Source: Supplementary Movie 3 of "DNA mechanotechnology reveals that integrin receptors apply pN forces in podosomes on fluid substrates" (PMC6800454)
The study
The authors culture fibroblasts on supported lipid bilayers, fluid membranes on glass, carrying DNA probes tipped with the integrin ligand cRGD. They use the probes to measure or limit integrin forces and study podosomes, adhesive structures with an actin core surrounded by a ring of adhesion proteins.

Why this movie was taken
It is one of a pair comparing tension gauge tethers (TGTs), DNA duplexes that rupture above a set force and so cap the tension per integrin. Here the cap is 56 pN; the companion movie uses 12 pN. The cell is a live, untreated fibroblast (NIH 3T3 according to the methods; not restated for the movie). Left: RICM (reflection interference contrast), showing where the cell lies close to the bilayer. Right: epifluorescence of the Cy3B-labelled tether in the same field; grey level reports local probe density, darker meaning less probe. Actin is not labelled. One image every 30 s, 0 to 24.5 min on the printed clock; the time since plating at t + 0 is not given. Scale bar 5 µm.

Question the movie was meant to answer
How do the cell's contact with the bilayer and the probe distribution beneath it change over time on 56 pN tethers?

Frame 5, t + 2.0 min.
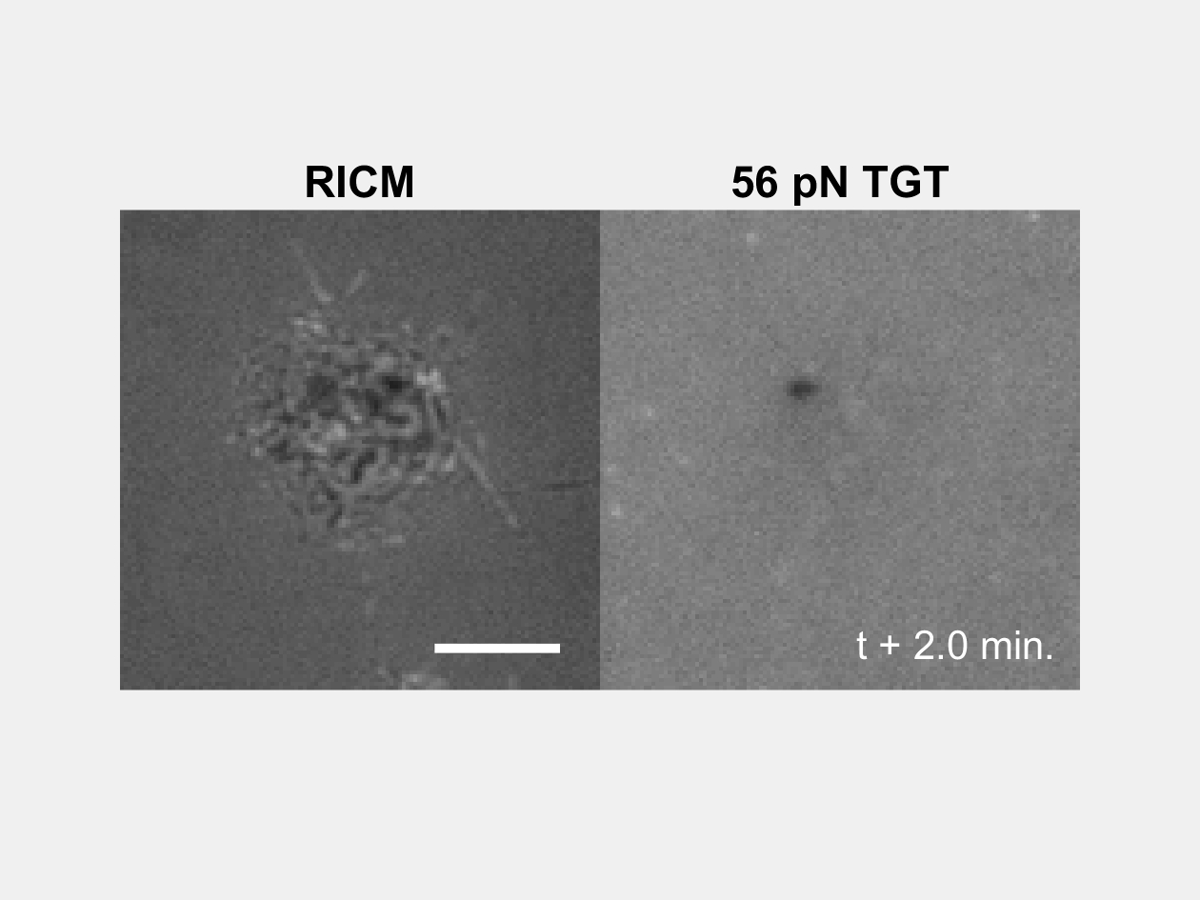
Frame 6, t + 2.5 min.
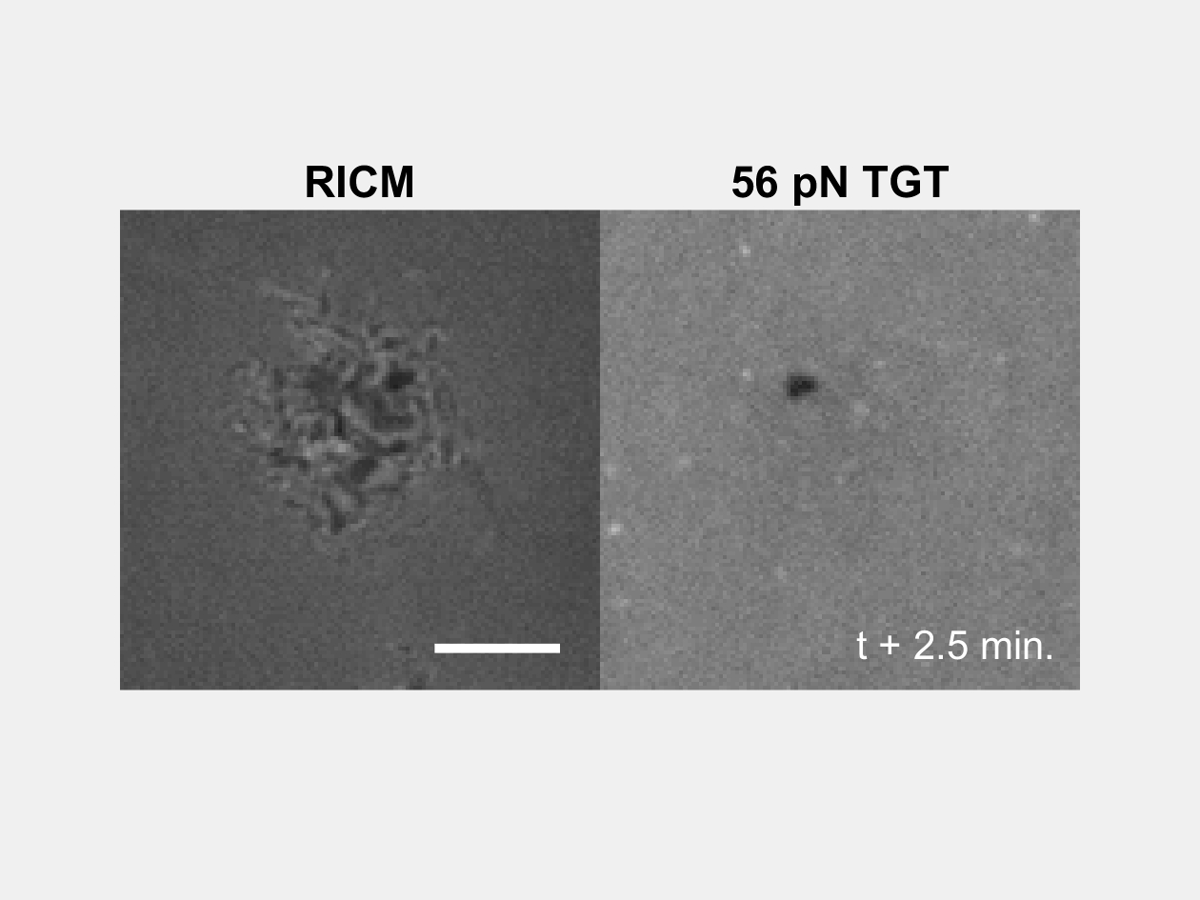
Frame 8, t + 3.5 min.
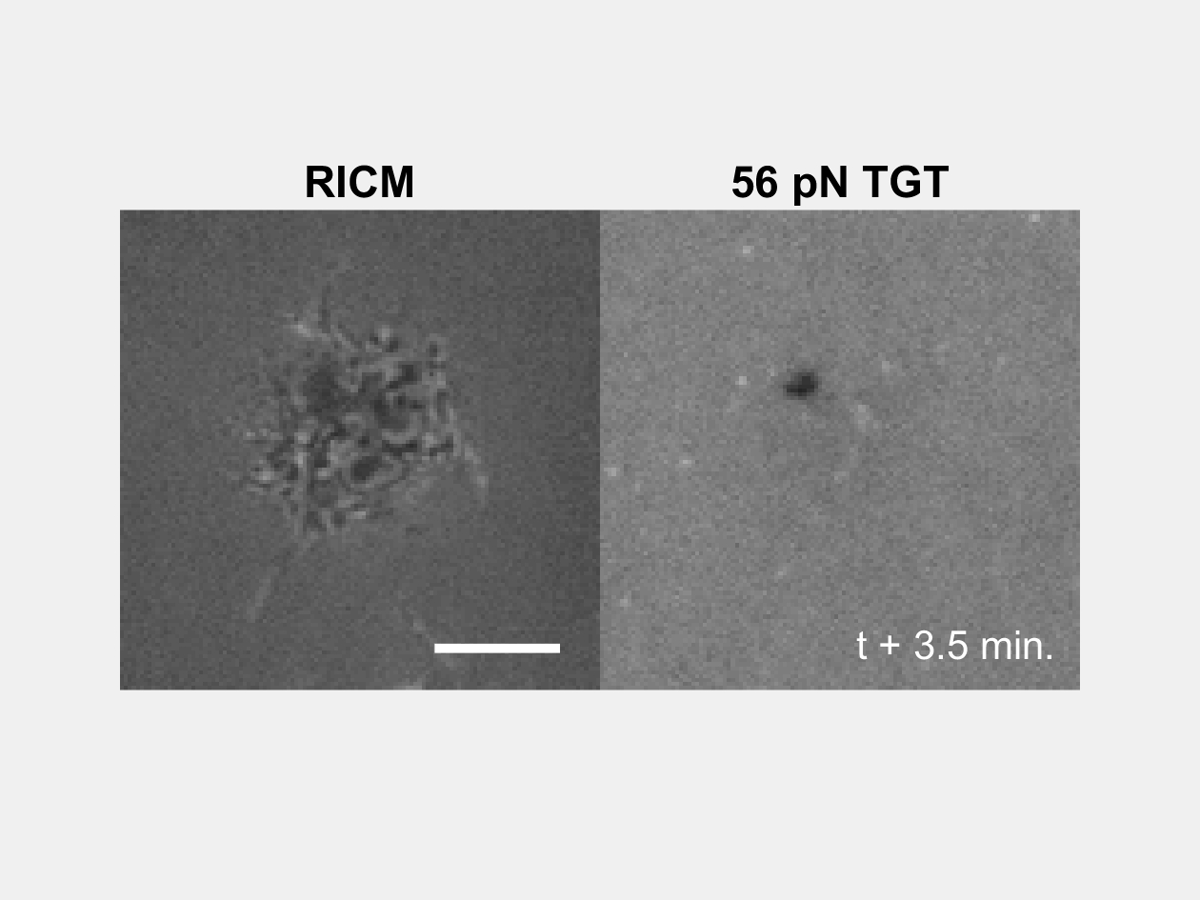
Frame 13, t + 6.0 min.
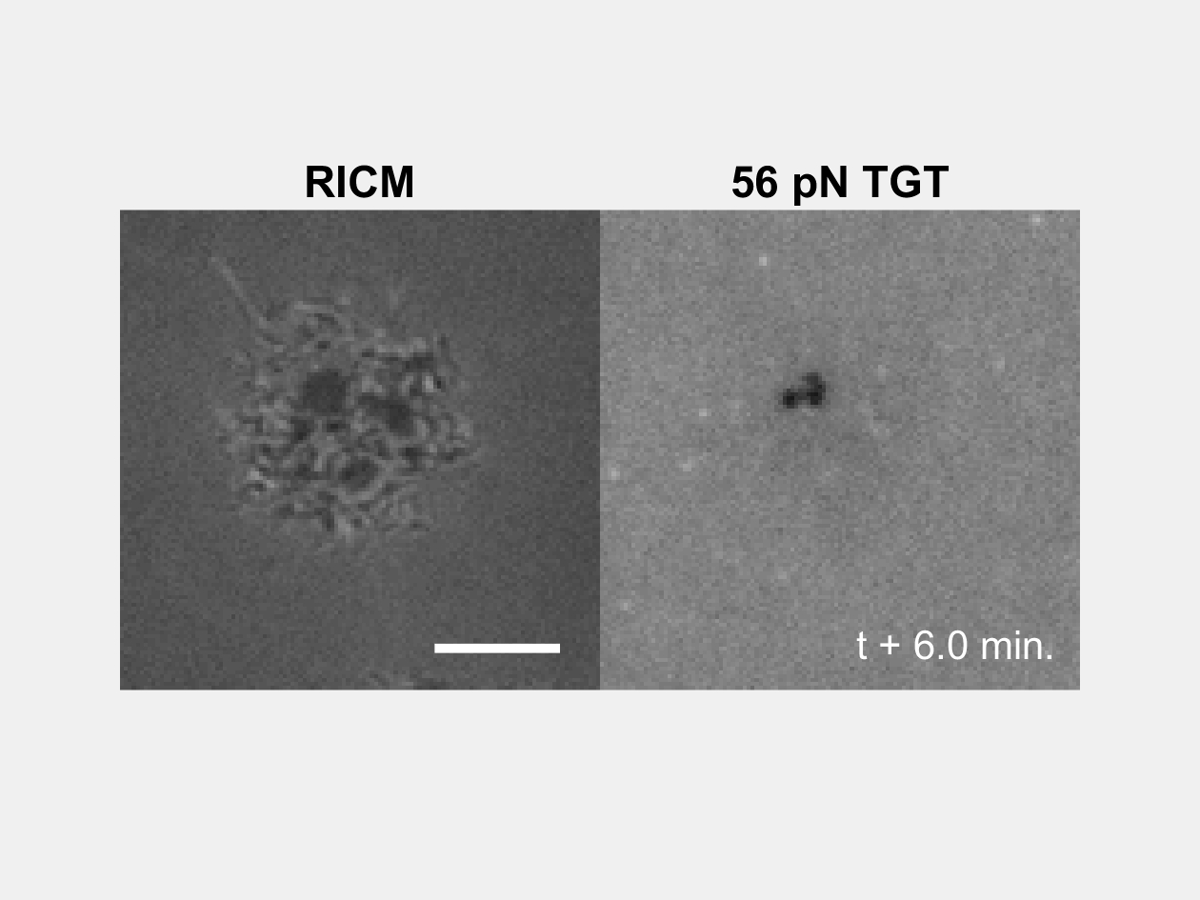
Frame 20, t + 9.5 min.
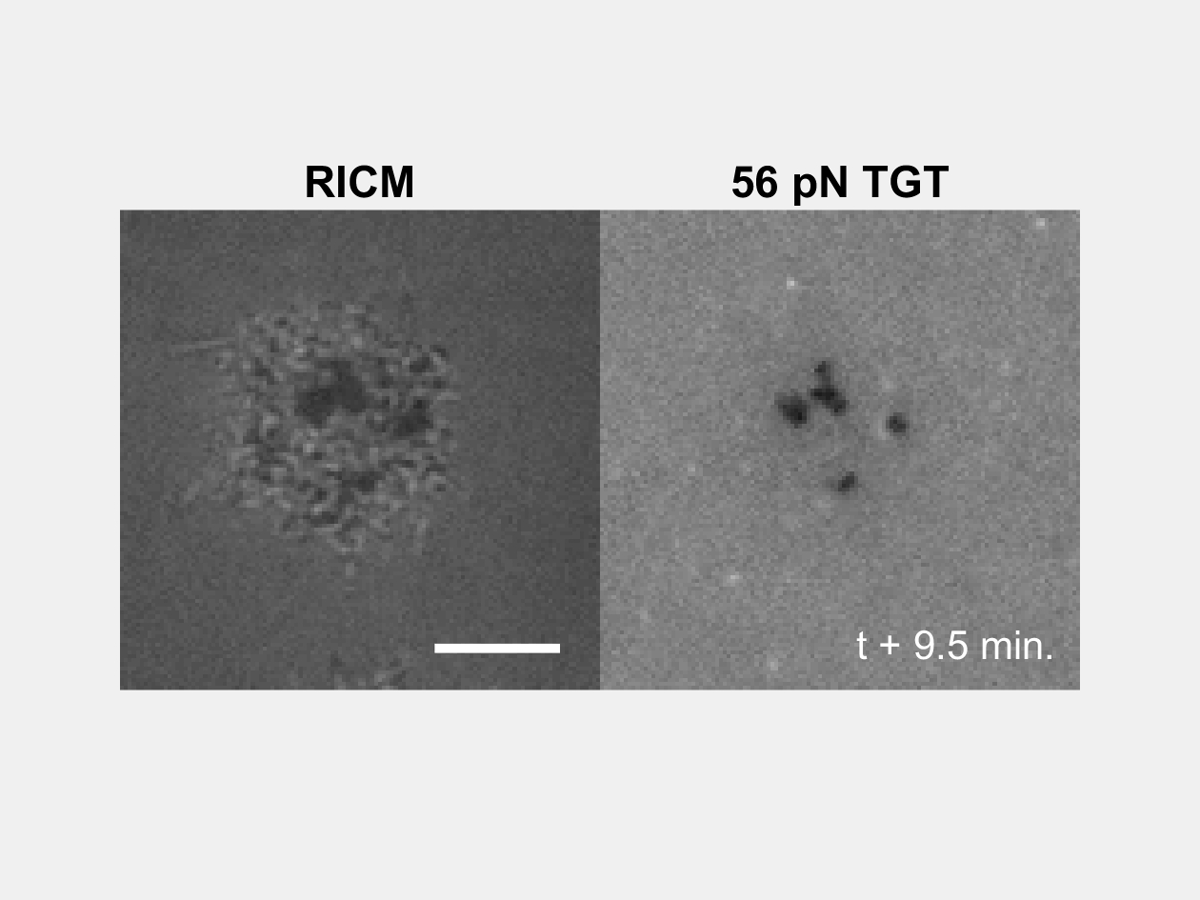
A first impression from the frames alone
A bull's-eye membrane topography precedes depletion at the third site by several minutes. Seen: from about 2.5–3.5 min RICM shows a compact dark contact enclosed by a bright band. At about 4.5–6 min it is a dark oval within an almost concentric bright outline. The tether image shows no depletion there until about 8.0 min, and by 7–8 min the concentric pattern has broken into irregular stripes. Established: nested RICM bands can mark a curved surface that is closest to the substrate at one point. Inference: the membrane may form a local bump against the bilayer before it excludes ligand. If the bump is driven by actin, pressing and ligand exclusion would be separable steps. Exclusion might need a later event such as flattening of the surround or ring integrins beginning to pull.

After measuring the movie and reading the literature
Ligand gathers at a contact before podosome hole
A target-like pattern in the interference image is real at one contact for about two minutes, but that contact is already gathering integrin ligand, so it is most likely an ordinary integrin cluster beside which a podosome later forms, an order of events the authors already report.

Three things the claim needs cannot be tested here: actin, integrin and absolute membrane height are not recorded. One that could be tested came out against it: of 4 holes whose onset is visible in the two TGT movies, only 1 was preceded by a bull's-eye lasting more than a single frame.

The first reader saw a target-like RICM pattern minutes before ligand vanished, and proposed that the membrane presses a bump on the bilayer before it excludes ligand.

The pattern itself is partly there. A dark contact of 0.6-0.95 µm2 is trackable from frame 7 into the later hole. A bright rim alone is ordinary: 45% of early dark blobs have one. A second ring is rare. It stands above the 95th percentile of 207 other blobs in frames 9-12 (4.0-5.5 min) and is gone by frame 13. At a strict cut it lasts 3 frames, the longest run in the movie; the runner-up lasts 2, and none of 269 blobs in the 12 pN movie lasts more than 1. The hole is clear at frame 17 (8.0 min), with weak signs from frame 14.

Beneath this contact the tether is enriched, by 7-10% in frames 7-11, above all 60 random discs in 5 of 5 frames, at RICM-dark pixels. The enrichment is weak, off-centre, and gone before the hole opens 0.6-0.8 µm away. Enrichment precedes the hole in all 4 sites scored, more strongly in the other three. It is not sufficient: most clusters in the 12 pN movie never gave a hole. Fig. 6c shows RICM-dark patches that are ligand-rich with little depletion, and Supplementary Fig. 9 places beta1 integrin in such clusters. A dark contact therefore need not hold a pushing core.

The best explanation is a nascent integrin cluster pinning the membrane to the bilayer, beside which a podosome core later forms (75%). What is seen is the order of dark contact, ligand enrichment and hole. The curved surround, the integrin content in this cell and any causal step are inferred. An early actin core at this contact is not excluded.

The order is already published. The authors report clusters, then tension and depletion (Fig. 2g; Supplementary Fig. 14). PMC7070051, the nearest other paper I opened, shows solid RGD-integrin clusters turning into doughnuts, with an IRM-dark core and curved membrane around it. What is left is one transient target at one contact. Pressing and exclusion as separable steps is not supported, and I score it low.

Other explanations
1. Actin-driven bump before exclusion (first reader). For: dark contact precedes the hole by about 4-5 min; core is IRM-darkest in PMC7070051. Against: ligand is enriched there, not merely unexcluded; the ring pattern preceded 1 of 4 holes scored; ligand-rich dark patches without holes on 12 pN. Untestable without actin, and a small core is not excluded. 10%.
2. Chance alignment of RICM texture. For: site chosen after the fact; 4 of 207 other blobs pass in single frames; site 1, already depleted, has a 2-frame run. Against: 3-4 consecutive frames at one contact, longest run among 226 blobs in Movie 3 and longer than any among 269 in Movie 2. About 25% for the rings alone.
3. Depletion already present but unresolved. Against: signal is above the surround in frames 7-11. For: weak -0.11 at frame 14, so onset may be 6.5 min and not 8.0. 5% for 4.0-5.5 min.
4. Drift, focus, bleaching or display. Backgrounds are steady (RICM 80-88, tether 127-131 grey levels) and no frames repeat. Under 3%.

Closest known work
PMC6800454 (source, opened): same system; cluster, then tension and depletion. Left over: RICM topography at the cluster before depletion.
PMC7070051 (opened by passages), nearest independent paper: REF52 fibroblasts on RGD-membrane; solid micron-sized RGD-integrin beta3 clusters become doughnuts as F-actin polymerises within; IRM darkest at the core, plasma membrane curved around it, RGD depleted at the core. Same: cluster to podosome, close contact with curved surround. Differs: in the passages read, curvature accompanies the core and is not timed before exclusion by IRM.
Left as new after both: one transient RICM target at one contact.
Not opened: PMC4846324 (integrin beta3 clusters on RGD membranes, abstract); PMC12407373 (integrin beta6 clusters, abstract); Yu et al. 2013 Cell Reports (seen only in the reference list).

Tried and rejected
Rim-closure score: not specific, 45% of blobs pass. Mean tether over the whole contact (0.96-1.0): uninformative, as the cluster fills only part of it. First in-cell null for enrichment was contaminated by depleted holes lowering the local reference; replaced by under-cell discs away from known sites. Bull's-eye score on unregistered 4-frame means did not isolate site 3. Second-ring score on site 2 and Movie 2 holes: negative. Site 1 is already depleted in frame 1, so its onset cannot be tested. Movie 2 threshold was 0.88 in place of 0.86 because its contrast is lower, so its negative is weak.

